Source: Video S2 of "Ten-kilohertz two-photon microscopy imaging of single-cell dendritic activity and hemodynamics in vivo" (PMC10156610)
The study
The authors build a two-photon microscope that scans small fields very fast with acousto-optic deflectors, alongside a slower resonant-galvo path for larger views, and test it on neurons and blood vessels in the auditory cortex of living, head-fixed mice.

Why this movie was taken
It is part of the blood flow test. A blood vessel is viewed through a cranial window in a GFP-transgenic mouse; the text says the mice were awake for these videos. Texas Red dextran (70 kDa), injected into the tail vein, labels the blood serum; the red blood cells are not themselves labelled. Single greyscale panel, no printed clock or scale bar. Recorded at 5000 frames per second (0.2 ms per frame) and slowed to 100 frames per second; many frames in the file appear to be duplicates. The listed pixel size for this mode is 0.133 µm, so the field is probably about 11 by 33 µm. The video number is inferred from file order and frame size.

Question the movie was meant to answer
Can the movement of blood cells through a vessel be followed at this frame rate, and what does it look like?

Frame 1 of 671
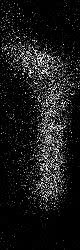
A cortical capillary carries blood through the auditory cortex of an awake mouse. A single layer of endothelium, wrapped by pericytes and astrocyte endfeet, encloses a lumen about as wide as a red cell, so erythrocytes normally deform and pass in single file, separated by plasma, delivering oxygen to nearby neurons. Texas Red dextran at 70 kDa is normally kept in the plasma by the blood-brain barrier, and red cells exclude it, so each cell should appear as a moving dark gap. In awake mouse cortex, median capillary red cell speeds are about 0.5–1.4 mm/s depending on depth (PMC9191662), only 0.1–0.3 µm per 0.2 ms frame, so this recording should sample each passage many times.

Here plasma fills a bent lumen, roughly 3.5–4 µm wide if the probable scale holds, made of an oblique arm and a straight segment. Weak signal opposite the arm marks a real side branch: a wider recording of the same vessel shows it leaving the bend, so this is a Y-shaped junction. Plasma signal also stops at the far end of the straight segment in that recording, where the vessel probably leaves the focal plane. Dye is somewhat sparser just below the bend, possibly a red cell, but so few photons per frame make this uncertain. One frame cannot show flow direction or speed.

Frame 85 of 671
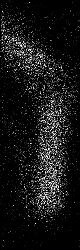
Red cells are passing from the straight segment toward the bend, separated by plasma, and the direction is clear from the first passages. Gaps in the Texas Red plasma enter at the far end of the straight segment and cover about 15 µm on the probable scale to the bend in roughly 3 ms nominally, near 5 mm/s. About five cross in these 17 ms, and the latest now sits at the bend with plasma on either side. In mid-segment the gaps measure about 7 µm, which suits one elongated mouse erythrocyte excluding dextran, with some blur. The faint dye left in the gaps probably comes from a thin plasma sleeve around the cell, or from plasma above and below it. Lumen width stays about the same, so passing cells explain the dimming better than constriction.

The junction divides this flow. One gap is already leaving along the oblique arm at the start. The next reaches the bend, and then the side branch loses dye while the arm brightens, so that cell probably takes the side branch. The signal always ends near the same place, so the vessel probably rises into focus there and is not blocked by a cell.

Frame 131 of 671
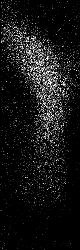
Red cells keep crossing the straight segment in quick succession and are shared between the two outlets of the junction. Two close gaps reach the bend; one enters the near arm as Texas Red plasma fills in behind it and clears the arm's far end a few milliseconds later, while the side branch loses dye at the same time, so probably one cell goes each way. Two further gaps follow. After the first, the side branch dims briefly and the arm then thins, so its route is uncertain. After the second, the side branch dims while the arm refills, which favours the side branch.

Now plasma fills the arm and bend, and dye is sparse along about 8–9 µm of the distal segment on the probable scale. That is long for one mouse erythrocyte, so two or more cells may be entering close together. The lumen outline changes little, which still favours passing cells over constriction. Gaps cross the straight segment at 5–6 mm/s nominally, fast for a cortical capillary but followed continuously, so this is not a mismatch between different cells.

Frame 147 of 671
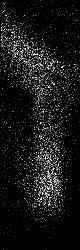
A close train of red cells is travelling from the straight segment toward the bend, driving a slug of plasma ahead of it. The rear edge of the Texas Red slug retreats from midway along the straight segment to the bend, at about 6 mm/s nominally, and its brightest part shifts into the oblique arm. The dye-poor stretch behind it reaches about 12 µm on the probable scale, too long for a single mouse erythrocyte, so two or more cells probably run nose to tail. Plasma then returns at the distal end, first weakly and then strongly, and now follows the train up the segment. The dye-poor stretch at present spans the bend and upper straight segment.

The side branch brightens as the slug reaches the junction and starts to dim as the cells arrive, as expected if plasma and cells are delivered to both outlets.

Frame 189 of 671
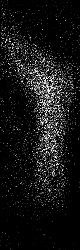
The red cell train passes through the junction and reaches both outlets. The dye-poor stretch crosses the bend and moves along the oblique arm, pushing the last of the bright plasma out of the arm's far end, while the side branch loses most of its dye at the same time. Texas Red plasma advances behind to fill the bend. Each new position joins the last without a jump, so the match is secure.

One more gap, probably a single erythrocyte, crosses the straight segment at about 5 mm/s nominally and reaches the bend. The arm and side branch both stay fairly dim afterward, so its route is unclear; it may linger at the branch mouth. In the arm, gaps advance at only about 1–2 mm/s, several times slower than upstream. Division of the flow would explain this, since each outlet receives only part of what the straight segment carries.

Plasma then runs nearly unbroken from the bend down the straight segment, a cell-poor interval, since red cells arrive unevenly. Now dye thins at the distal end as the next cell enters there.

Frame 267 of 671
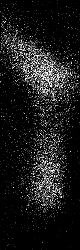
Red cells come in rapid succession through the straight segment and are distributed at the junction. At least five dye-poor gaps cross in these 15.6 ms, spaced roughly 2–5 ms nominally, each advancing from the distal end to the bend at about 6 mm/s. The first clearly continues into the oblique arm, which thins while Texas Red plasma fills the bend behind it and then brightens again. A later one does the same. The gaps between and after them are weaker; they fade at the junction, and the side branch dims around then, so some may go that way. The last gap now sits just below the bend.

This is about 300 cells per second. Awake cortical capillaries average about 40, and 154 was the most found in 978 (PMC6636997). A branch close to an arteriole would carry far more, with about 540 cells per second measured through precapillary sphincters at the mouths of such branches (PMC6971292). Lumen width holds steady.

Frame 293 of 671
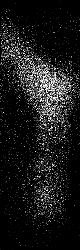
A red cell is diverted into the side branch, and a cell-poor stretch of plasma follows it. The gap just below the bend moves into the bend while Texas Red plasma fills in behind it. The side branch then loses dye and recovers, whereas the oblique arm stays bright throughout, so this cell almost certainly left by the side branch. Plasma next runs almost unbroken through the straight segment, bend and arm for about 2 ms nominally, one of the clearest cell-poor intervals so far.

Dye then thins at the distal end as more cells enter, and the leading gap now lies midway along the straight segment, moving at about 5 mm/s nominally. Small rapid shifts of the whole vessel repeat every 2 ms, too regular and too fast for brain movement, so they come from the scan and do not affect the direction. The longer spacing between cells shows how uneven their arrival is.

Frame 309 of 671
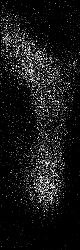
A train of red cells is approaching the bend, and plasma ahead of it moves into the oblique arm. The gap noted midway along the straight segment proves to be the front of a long dye-poor stretch: most of the segment stays dim for about 3 ms nominally, with only faint Texas Red between the gaps, as expected for several erythrocytes in close file with thin plasma between them. The front moves up to the bend at about 5 mm/s nominally while the arm is still bright.

Now a strong plasma slug has entered the distal end behind the train, the bend and upper straight segment are dye-poor for roughly 10 µm on the probable scale, and the brightest leading plasma has shifted from the bend into the arm. The side branch stays bright while the bend is full and dims as the train arrives, so cells are probably entering it as well.

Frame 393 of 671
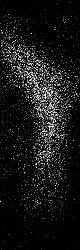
Red cells cross the straight segment about every 3–5 ms nominally and divide between the oblique arm and the side branch. The train first empties the arm almost completely, and the side branch dims too, before Texas Red plasma refills bend and arm. Further gaps then advance to the bend. One of these, about 7 µm long on the probable scale and moving at about 6 mm/s, is followed by dimming of the arm, so it probably continues there. A longer dye-poor stretch comes next, perhaps two cells. It reaches the bend, the side branch dims, and the arm brightens instead, so these cells probably take the side branch.

The gaps seen leaving along the arm take more than twice as long to cover the same distance there as in the straight segment. Plasma now fills the arm through the upper straight segment, while the distal end is dye-poor as the next cells enter.

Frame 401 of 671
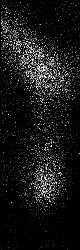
An erythrocyte, or two close together, is crossing the straight segment toward the bend. The dye-poor distal end in the last note is that cell entering. The rear edge of the Texas Red plasma slug ahead retreats from below midway along the straight segment to just below the bend, while plasma refills the distal end behind, first weakly and then strongly. Both borders of the gap advance together, with little change in the lumen outline, favouring a passing cell over constriction.

The gap spans about 8 µm on the probable scale, long for one mouse erythrocyte but possible for a stretched cell or a close pair. Its centre moves at about 5 mm/s nominally, in line with earlier passages. Plasma still fills the bend, the arm and part of the side branch ahead of it.

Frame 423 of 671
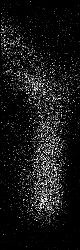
Two red cell passages follow closely here, and the first is followed through the turn into the oblique arm. The gap below the bend shortens and moves into the bend as Texas Red plasma advances behind it, first up the straight segment, then into the bend, and the near arm then loses dye. The side branch dims only briefly. The gap crosses the straight segment at about 5 mm/s nominally but takes about 2 ms to move 3–4 µm from the bend into the arm. Slowing is expected where the flow divides, because each outlet carries only part of it.

Dye then thins distally and a second gap, probably another erythrocyte, crosses to just below the bend. Plasma now fills the straight segment behind it while the bend dims and the first gap still occupies the near arm. The side branch is losing dye again, so the second cell may be turning into it, but its route is not yet clear.

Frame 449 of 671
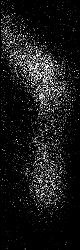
A red cell appears to linger at the mouth of the oblique arm. The dye-poor region in the near arm stays within about 2 µm on the probable scale for roughly 4–5 ms nominally, although cells cross the whole straight segment in about 3 ms. Texas Red plasma meanwhile fills the straight segment and the lower part of the bend, and only later spreads into the arm, until the lumen is almost continuous. The second cell from the last note cannot be assigned: the side branch stays dim as it arrives, and the near arm is already occupied, so it may have taken the side branch or joined the first cell. Red cells are known to pause at branch points before entering either outlet (PMC13351919), and a cell draped over the divider would fit here.

The next erythrocyte then enters distally, and its gap of about 7 µm now lies in the upper half of the straight segment with plasma returning behind it, moving at 5–6 mm/s nominally.

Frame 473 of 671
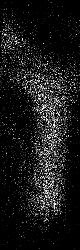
Two red cells pass in turn, and the first is the one that enters the oblique arm. Its gap moves from the upper straight segment to the bend, dims the bend only slightly, and then appears in the near arm while the second gap is still below the bend, so the two cannot be the same cell. By now it lies in the near half of the arm, with the last of the leading Texas Red plasma at the arm's far end. The second gap crosses the straight segment at about 4–5 mm/s nominally and fades at the bend while the side branch dims, so this cell probably turns into the side branch. Plasma fills steadily behind both.

In the arm the first gap covers about 2 µm in 2 ms on the probable scale, near 1 mm/s, well below its speed upstream. Division of the flow at the junction explains this better than resistance at the turn alone, although vessel tilt could add to it.

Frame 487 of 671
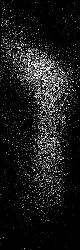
The erythrocyte in the near part of the oblique arm completes its passage, leaving through the arm's far end, so this cell can be followed from the straight segment through the turn. The leading Texas Red plasma remnant fades at the far end of the arm while plasma behind the cell first builds at the bend, then fills the near arm. By now bend and near arm are bright, the far arm has begun to clear, and the side branch has refilled too, so both outlets are receiving plasma.

The gap moves about 3 µm along the arm on the probable scale in 2 ms, roughly 1–2 mm/s nominally. The whole vessel also appears shifted, but this is the scan's regular jitter and not tissue movement. The arm speed stays well below the 4–6 mm/s of the straight segment, which supports slowing where the flow divides.

Dye is now thinner along the distal straight segment as the next cell or cells enter.

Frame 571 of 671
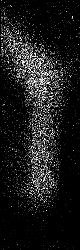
Two red cells or close groups pass in turn, and they take different outlets. The distal thinning in the last note is the first of them entering: its gap crosses the straight segment, then interrupts the near arm and leaves along it, with some dimming of the side branch. Plasma then fills the straight segment, bend and both outlets without a break for about 4 ms nominally, the longest cell-poor interval so far.

A second gap, about 7 µm long on the probable scale, then enters and crosses to the bend at about 6 mm/s nominally. The side branch loses nearly half of its dye as the gap reaches the junction, while the arm thins only slightly, so this cell probably goes mainly into the side branch. Bend and arm are full again now.

The passages come about 10 ms apart, much more widely spaced than before. The vessel has also begun to drift slowly sideways, probably tissue movement, across the line of flow and too slowly to mimic a passing cell.

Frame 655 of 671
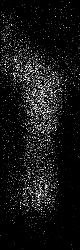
Red cell traffic changes from a single cell to a dense train. The first gap, about 6 µm long on the probable scale, crosses the straight segment and reaches the bend; the side branch then dims while the arm stays bright, so this cell probably leaves by the side branch. After a short cell-poor interval, about six gaps follow roughly 2 ms apart nominally, nearly 500 cells per second for about 11 ms. The whole lumen dims as they crowd in with little plasma between them, and first the side branch and then the arm lose Texas Red, so the train is shared by both outlets. Individual cells cannot be followed through the junction in this crowd.

Now the last gap sits midway along the straight segment with plasma returning behind it, while the arm is still partly depleted. The vessel has drifted sideways by about 1 µm, probably tissue movement.

The recording spans only about 0.13 s nominally, little more than one mouse heartbeat, so it cannot show whether flow pulses with the heart.

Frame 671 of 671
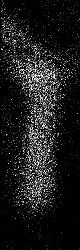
The last erythrocyte crosses the straight segment, reaches the bend and appears to enter the oblique arm. Its gap shifts to just below the bend, then weakens the bend, then thins the near arm. Texas Red plasma fills the straight segment and then the bend behind it, while the slug ahead moves into the arm. The side branch dims briefly as the gap arrives and then refills, which fits the arm as this cell's main route. Plasma is now nearly continuous from the distal end through the bend, a brief cell-poor interval.

The gap crosses the straight segment at about 6 mm/s nominally, within the range of earlier passages. The recording ends before the gap can be followed along the arm, so its slowing there cannot be tested.

Individual cells can therefore be followed well along the straight segment at this frame rate, and sometimes into one outlet or the other. Absolute speed still needs confirmed scale and timing.

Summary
A vessel in awake mouse auditory cortex, a capillary about 3.5 µm wide on the probable scale, carries red cells separated by plasma to a Y-shaped junction. The cells exclude Texas Red dextran, so each passes as a dye-poor gap, mostly 6–8 µm long, while lumen width changes little, which favours passing cells over constriction. Flow runs from the straight segment to the bend and there divides between the oblique arm and a side branch opposite it. A wider recording of the same vessel shows this branch and gaps moving out along it.

About 30 gaps or close groups cross the straight segment in 134 ms nominally. Each moves at roughly 4–6 mm/s, and the direction is clear from the first passages. Some continue into the arm (about 15–23, 80–88 and 90–97 ms). Others reach the bend and are followed by dimming of the side branch while the arm stays bright (about 53–55, 109–112 and 117–119 ms). At about 83–88 ms a gap lingers at the mouth of the arm. Cell-poor intervals, as at 104–107 ms, alternate with crowded trains, as at 120–131 ms.

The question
The movie largely answers it. Blood cell movement can be followed at this frame rate: in the straight segment nearly every gap advances continuously from the distal end to the bend, with plasma refilling behind it. Frames 7–25, 393–415 and 539–557 show this well. Following a cell through the junction is harder, because gaps weaken there and may enter either outlet, and close trains cannot be split into single cells. Rapid shifts of the vessel repeat every 2 ms, so they are scan jitter; a slow sideways drift late in the recording is probably tissue movement. Neither explains the advances. Direction is secure. Absolute speed is not, because scale and timing are unconfirmed; alternate frames never repeat, so duplication could at most double the nominal values.

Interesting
First, cell traffic is fast and uneven: over 200 gaps per second nominally, with spacing from about 2 to 10 ms. Awake cortical capillaries average about 40 cells per second and 0.7 mm/s (PMC6636997), but first-order capillaries off penetrating arterioles reached 4.7 mm/s, and their precapillary sphincters carried about 540 cells per second (PMC6971292). A high-flow branch near an arteriole is therefore a reasonable guess. Unevenness is sure; the absolute rate is not. Confirmed timing and tracing of the vascular tree would test it.

Second, gaps slow at the junction, from about 5–6 mm/s in the straight segment to roughly 1–2.5 mm/s in the arm and about 3 mm/s in the side branch. Splitting one stream between two outlets would produce this. Confidence in the slowing is fairly high; vessel tilt and branch calibre could alter the numbers. A z-stack would test it.

Third, successive cells take different outlets, and one seems to pause at the arm's mouth. Red cells in other vessels linger at branch points, which changes how cells are shared downstream (PMC13351919). Confidence is moderate for routing and low for lingering, since two cells arriving in turn could look alike. Labelled red cells tracked in both outlets would test it.

